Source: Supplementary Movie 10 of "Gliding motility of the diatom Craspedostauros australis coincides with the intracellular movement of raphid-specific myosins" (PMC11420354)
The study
Raphid diatoms are single-celled algae with a rigid silica wall and a long slit, the raphe, and can glide on surfaces. The authors tag actin and four myosins found only in raphid diatoms (CaMyo51A-D) with GFP and image them in living cells, to test whether they could take part in gliding.

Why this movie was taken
It is one of a series of single live cells filmed to compare cell movement with the behaviour of a tagged myosin. The cell expresses CaMyo51B-GFP. Imaging is by TIRF microscopy, which shows only what lies close to the coverslip; changes in the cell's height can alter brightness. Upper panel: myosin-GFP in green, chloroplast autofluorescence in magenta, used to track the cell. Lower panel: GFP only, in grey, shifted and rotated computationally to hold the cell in place; black borders come from this registration. One frame every 0.1 s, clock 0 to 20 s. Scale bar 5 µm.

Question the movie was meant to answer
How does the CaMyo51B-GFP signal behave within the cell, and how does this relate to any movement of the cell itself?

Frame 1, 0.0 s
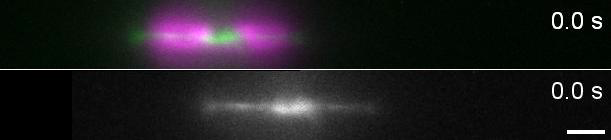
This raphid diatom is a single cell in a rigid silica shell, so it cannot crawl by changing shape. It glides along its raphe, the long slit in the valve, through which it secretes adhesive mucilage. In raphid diatoms generally, two actin bundles lie just beneath the plasma membrane along the raphe. The long-standing model holds that myosins walking on these bundles pull on membrane proteins linked to the mucilage strands; because the strands are stuck to the surface, the cell is pushed the opposite way. CaMyo51B is one candidate motor. If it takes part, its movement along the raphe should relate in direction and speed to the cell's own travel.

At the start, CaMyo51B-GFP lies in a thin line along the cell's long axis, about 22 µm end to end, as expected for a motor on the raphe-associated actin, although actin is not labelled here. The motor is most concentrated mid-cell, between the two chloroplast regions, probably in the central cytoplasm around the nucleus, where a reserve pool could sit. The line is fainter in one arm, which could mean less motor there or a tilt lifting that end from the coverslip. One frame cannot show whether cell or motor is moving.

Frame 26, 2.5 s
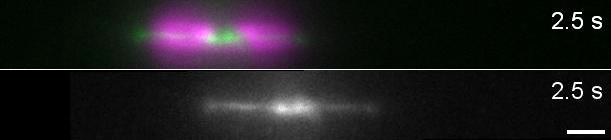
The cell is essentially at rest, and its CaMyo51B is too. The chloroplasts and the motor line shift together along the cell axis by only about 0.3 µm in 2.5 s. Gliding raphid diatoms typically cover a micrometre or more each second, so this is either slight creep or passive drift, not real gliding.

Within the cell, CaMyo51B-GFP keeps the same layout: a mid-cell concentration with thin arms along the presumed raphe. No patch clearly leaves the centre or travels toward a pole, and the fainter arm stays faint, so any tilt or uneven loading has lasted through this interval.

A motionless cell with no net motor redistribution fits the idea that the two are linked, but only weakly. Motors might be idle, or pulling in opposition on adhered strands. A smooth, continuous line could also hide motors moving both ways in balance. This interval serves as the resting baseline.

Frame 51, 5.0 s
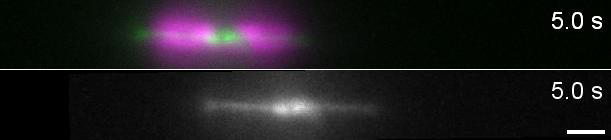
The cell stays at rest, and CaMyo51B keeps its resting arrangement. The chloroplasts hold their position to within about 0.2 µm from 2.5 to 5.0 s, so the slight creep seen earlier has not grown into gliding and was probably drift or a small settling movement.

CaMyo51B-GFP remains concentrated mid-cell, with thin arms along the presumed raphe and a faint spot at the tip of the brighter arm. Small changes in the grain of the central pool are no larger than frame-to-frame flicker, and no patch can be followed outward along an arm. A mid-cell pool this stable over seconds suggests motor that is held there, or exchanging without net flow, rather than a cluster in transit. Motor on the raphe line is therefore not enough by itself to move the cell: it may be inactive, balanced in both directions, or not coupled to adhered mucilage.

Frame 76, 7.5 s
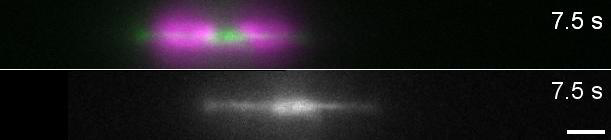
CaMyo51B begins to move inside a cell that is still not gliding. Between about 5.1 and 5.8 s a faint stretch of motor in the brighter arm runs toward the cell centre at roughly 5 µm/s. At about 6 s the cell slips back by some 0.2 µm, away from its fainter arm, and swivels by nearly 2°. From then on, weak streaks in the fainter arm also run toward the centre, at about 4 µm/s, and the cell creeps about 0.25 µm the other way, leaving almost no net displacement by 7.5 s.

Each small shift is opposite to the motor run that accompanies it, as expected if motors pull on adhered mucilage. The two arms may be working against each other, since their motors head for the centre from opposite sides; a tug-of-war between motor complexes has been proposed for reversals in this species (PMC13056149). The streaks are close to the noise, so this is suggestive only.

The inner half of the fainter arm brightens by about two thirds, while its outer half and the chloroplasts hardly change, so tilt explains this poorly. The streaks suggest motor is attaching along this arm and moving inward to the pool, rather than flowing out of the pool into the arm.

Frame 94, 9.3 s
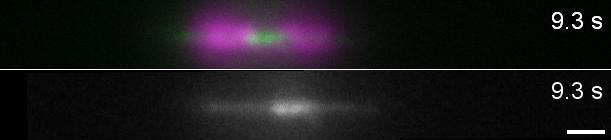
The cell has started to glide. It creeps by about 0.4 µm from 7.5 to 8.1 s, then jumps nearly 1 µm between 8.1 and 8.3 s and has covered roughly 5 µm by 9.3 s, at about 4 µm/s, swivelling slightly before realigning. So sudden a start suggests that opposing forces became unbalanced or a stuck mucilage strand let go, though neither is visible here.

The cell travels toward the arm where motor had been gathering, so that arm now leads. By about 8 s the two arms are almost equally bright. CaMyo51B then streams rearward along the leading arm, beginning just before the jump. A bright cluster enters the leading side of the mid-cell pool at about 8.3 s, makes it compact, and crosses to its trailing side by 9.3 s. Relative to the cell, the cluster moves back at about 4 µm/s, close to the forward speed of the cell, so it nearly keeps its place over the surface. That is what the model expects of motors pulling on adhered mucilage.

Both arms dim together at about 8.3 s and again at 9.2-9.3 s, as do both chloroplasts, so the whole cell probably lifted slightly; the dimming is not a loss of motor from one arm.

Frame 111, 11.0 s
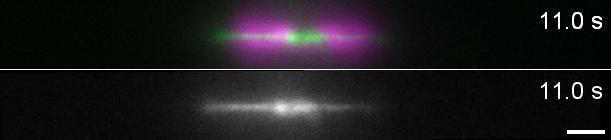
The cell keeps gliding in the same direction, covering about 5-6 µm between 9.3 and 11.0 s. That averages about 3 µm/s, with slower and faster stretches but no stop or reversal, as might be expected if mucilage strands attach and release unevenly.

The CaMyo51B cluster that crossed the mid-cell pool now leaves it and runs down the trailing arm. Its front advances toward the rear from about 9.4 s to 10.2 s, at some 4-5 µm/s relative to the cell, and the arm fills behind it to become a nearly continuous line by 11.0 s, about twice as bright as at 9.3 s. In the thin, faint leading arm, streaks run the same way, toward the centre, at about 5 µm/s. Motor in both raphe arms is therefore moving rearward while the cell moves forward, as the standard model predicts.

The trailing arm gains far more than the chloroplasts, which brighten by only a few percent, so settling of the whole cell can explain little of it. The motor moves rearward slightly faster than the cell advances, so it is not simply a mark fixed to the surface; some motor may slip, or pull strands that are not firmly held.

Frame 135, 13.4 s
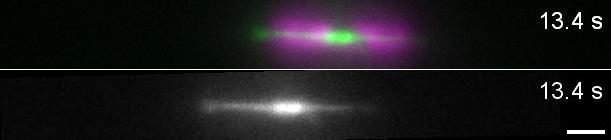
The cell is still gliding the same way but more slowly, covering about 5 µm in 2.4 s, or roughly 2 µm/s. It slows to about 1 µm/s until about 11.6 s, then picks up again while turning slightly. Uneven mucilage attachment and release could cause this, though the strands are not visible.

A second cluster of CaMyo51B comes in from the leading arm at about 11.6 s and moves rearward through the mid-cell pool. The leading side of the pool brightens first and then dims, while the trailing side becomes brightest by 13.4 s. The cluster moves back at about 2.5 µm/s relative to the cell, close to the cell's forward speed, so it again nearly holds its place over the surface. The first cluster moved faster when the cell was faster, which strengthens the link between motor travel and gliding.

Finer streaks run rearward in both arms, at about 3-5 µm/s. The trailing arm keeps a continuous line ending in a blurred spot at the rear tip, which stays about as bright, so little extra motor gathers there. The chloroplasts do not brighten with the pool, so whole-cell settling explains its brightening poorly.

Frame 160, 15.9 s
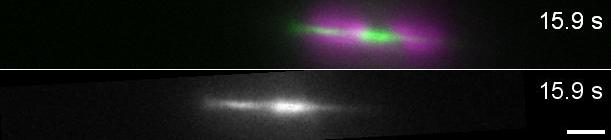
The cell keeps gliding in the same direction but slows. It covers about 4.4 µm in 2.5 s, holding a little over 2 µm/s until about 14.5 s and then falling to about 1 µm/s by 15.6 s, while its long axis swivels by a few degrees. Drag, fewer engaged motors or a poorly released strand could slow it; the mucilage remains unseen.

CaMyo51B in the leading arm still streams toward the centre, in thin streaks moving at about 5.5 µm/s relative to the cell. This is much faster than the cell's own 1-2 µm/s, so most of this motor must be moving rearward over the surface too, rather than being held in place by a fixed strand. Fast motor without fast gliding suggests that only part of it is coupled to firm adhesions.

The rear bias strengthens: the leading arm dims by about a fifth, while a stretch partway along the trailing arm brightens from about 15 s and is distinct by 15.9 s. Motion there is slower and less clear, perhaps 2 µm/s rearward, so motor arriving from the front may be piling up. The chloroplasts dim slightly instead of brightening, so the cell settling does not explain this stretch.

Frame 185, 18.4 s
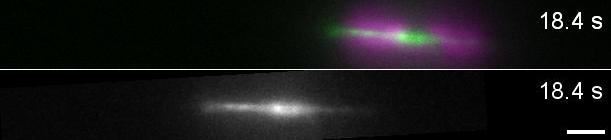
The cell keeps gliding in the same direction and speeds up again, from about 1 µm/s to just over 2 µm/s by 16.8 s, covering about 4.5 µm in 2.5 s with no stop or reversal.

The recovery coincides with a third CaMyo51B cluster travelling rearward. It gathers where the leading arm meets the mid-cell pool, at about 16.3 s, and crosses the pool to its trailing side by about 18.3 s, moving back at close to 3 µm/s relative to the cell. As it crosses, the leading side of the pool dims and its brightest point shifts about 2 µm toward the trailing arm. Streaks also run rearward in the leading arm, at about 6 µm/s, and in the trailing arm, at about 4-5 µm/s. Both arms and the pool therefore carry motor the same way, opposite to gliding and somewhat faster, so part of the motor probably slips rather than pulling on firmly stuck mucilage.

The bright stretch in the trailing arm loosens into a more even line by 17.6 s, probably as its motor moves on, and a diffuse spot persists at the tip. The leading arm stays faint although its chloroplast remains visible, so tilt alone is a weak explanation.

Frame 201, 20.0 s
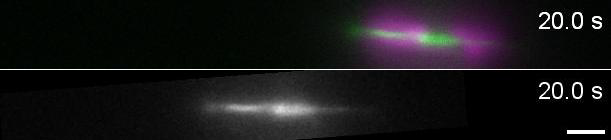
The cell is still gliding the same way when the movie ends, covering about 3 µm in 1.6 s. It moves at roughly 1.5 µm/s until 19.1 s, jumps forward by about 1 µm in 0.3 s, then slows again, so the drive is less steady. Uneven release of mucilage strands could cause this.

CaMyo51B-GFP in the faint leading arm still runs toward the centre in thin streaks, at about 5.5 µm/s. In the trailing arm the picture is mixed. A bright stretch persists partway along it, and in the last second a weak feature near that stretch appears to drift toward the centre, against the general flow, while the cell is still moving forward. It is barely above the noise, but it could mean that some motor here walks the other way. The rear tip spot dims slightly, and the mid-cell pool loses its peak on the trailing side as no new cluster arrives.

Overall, rearward motor travel accompanies forward gliding and begins just before it, which fits motors driving the cell. It does not prove it: the motor often moves faster than the cell, the mucilage link is not seen, and this cell never makes a sustained reversal.

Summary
This diatom glides inside a rigid shell. In the standard model, myosins on raphe-associated actin pull membrane-linked, adhered mucilage rearward, driving the cell forward; neither actin nor mucilage is labelled here. From 0 to about 8.1 s the cell stayed within about 1 µm, with CaMyo51B-GFP in a mid-cell pool and thin arms along the presumed raphe, one fainter than the other. Motor began to run toward the centre, weakly in the brighter arm at 5.1-5.8 s and then in the fainter arm from about 6 s, which brightened until both arms were nearly equal, while the cell rocked by about 0.2 µm. The cell then started abruptly, moving toward the formerly fainter arm at about 4 µm/s. Motor streamed rearward from this leading arm, and a cluster crossed the mid-cell pool and ran down the trailing arm by about 10.2 s. Both arms and both chloroplasts dimmed briefly at about 8.3 and 9.2-9.3 s, probably because the cell lifted. The cell kept its direction to 20.0 s, travelling about 28 µm in all, slowing near 11.4 and 15.6 s. Two more clusters crossed the pool rearward, from 11.6 and 16.3 s, and the trailing arm stayed the brighter one.

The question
Largely answered for this cell. At rest, CaMyo51B-GFP is mostly still. During gliding it moves along the presumed raphe in both arms, opposite to the cell's travel. Clusters crossing the pool move back at about 4 µm/s when the cell glides at 3.6 µm/s, and near 3 µm/s when it glides at 2-2.4 µm/s, so they roughly match it and nearly hold their place over the surface. Streaks in the leading arm are faster, about 5-6 µm/s. Motor in that arm moves before the cell does, so it is not a mark fixed to the surface being passed over. The brightness shift toward the trailing arm is a likely result of this flow. The movie shows direction, timing and approximate speed, not cause; height changes affect brightness, and one cell that never makes a sustained reversal cannot test whether the flow reverses with it.

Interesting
First, motor in the future leading arm began moving toward the centre about 2 s before the cell took off, after opposite-directed motor in the other arm. The rest may be a tug-of-war that one arm wins. The motor runs at rest are weak; imaging many starts, with the direction of each arm measured before release, would test it.

Second, leading-arm motor moves two to three times faster than the cell once gliding slows to about 2 µm/s. Some motor may be uncoupled from adhered mucilage, or strands may slip. The speed difference is fairly certain, the cause is not; imaging labelled mucilage together with the motor would show whether they travel together.

Third, gliding began suddenly and its speed later varied, including a jump of about 1 µm in 0.3 s near 19.1 s, while the cell's recovery after 16.3 s coincided with a fresh motor cluster. Arriving motor or uneven release of strained adhesions could each cause this. Measuring traction alongside motor flow, with an independent height measurement, could separate them.

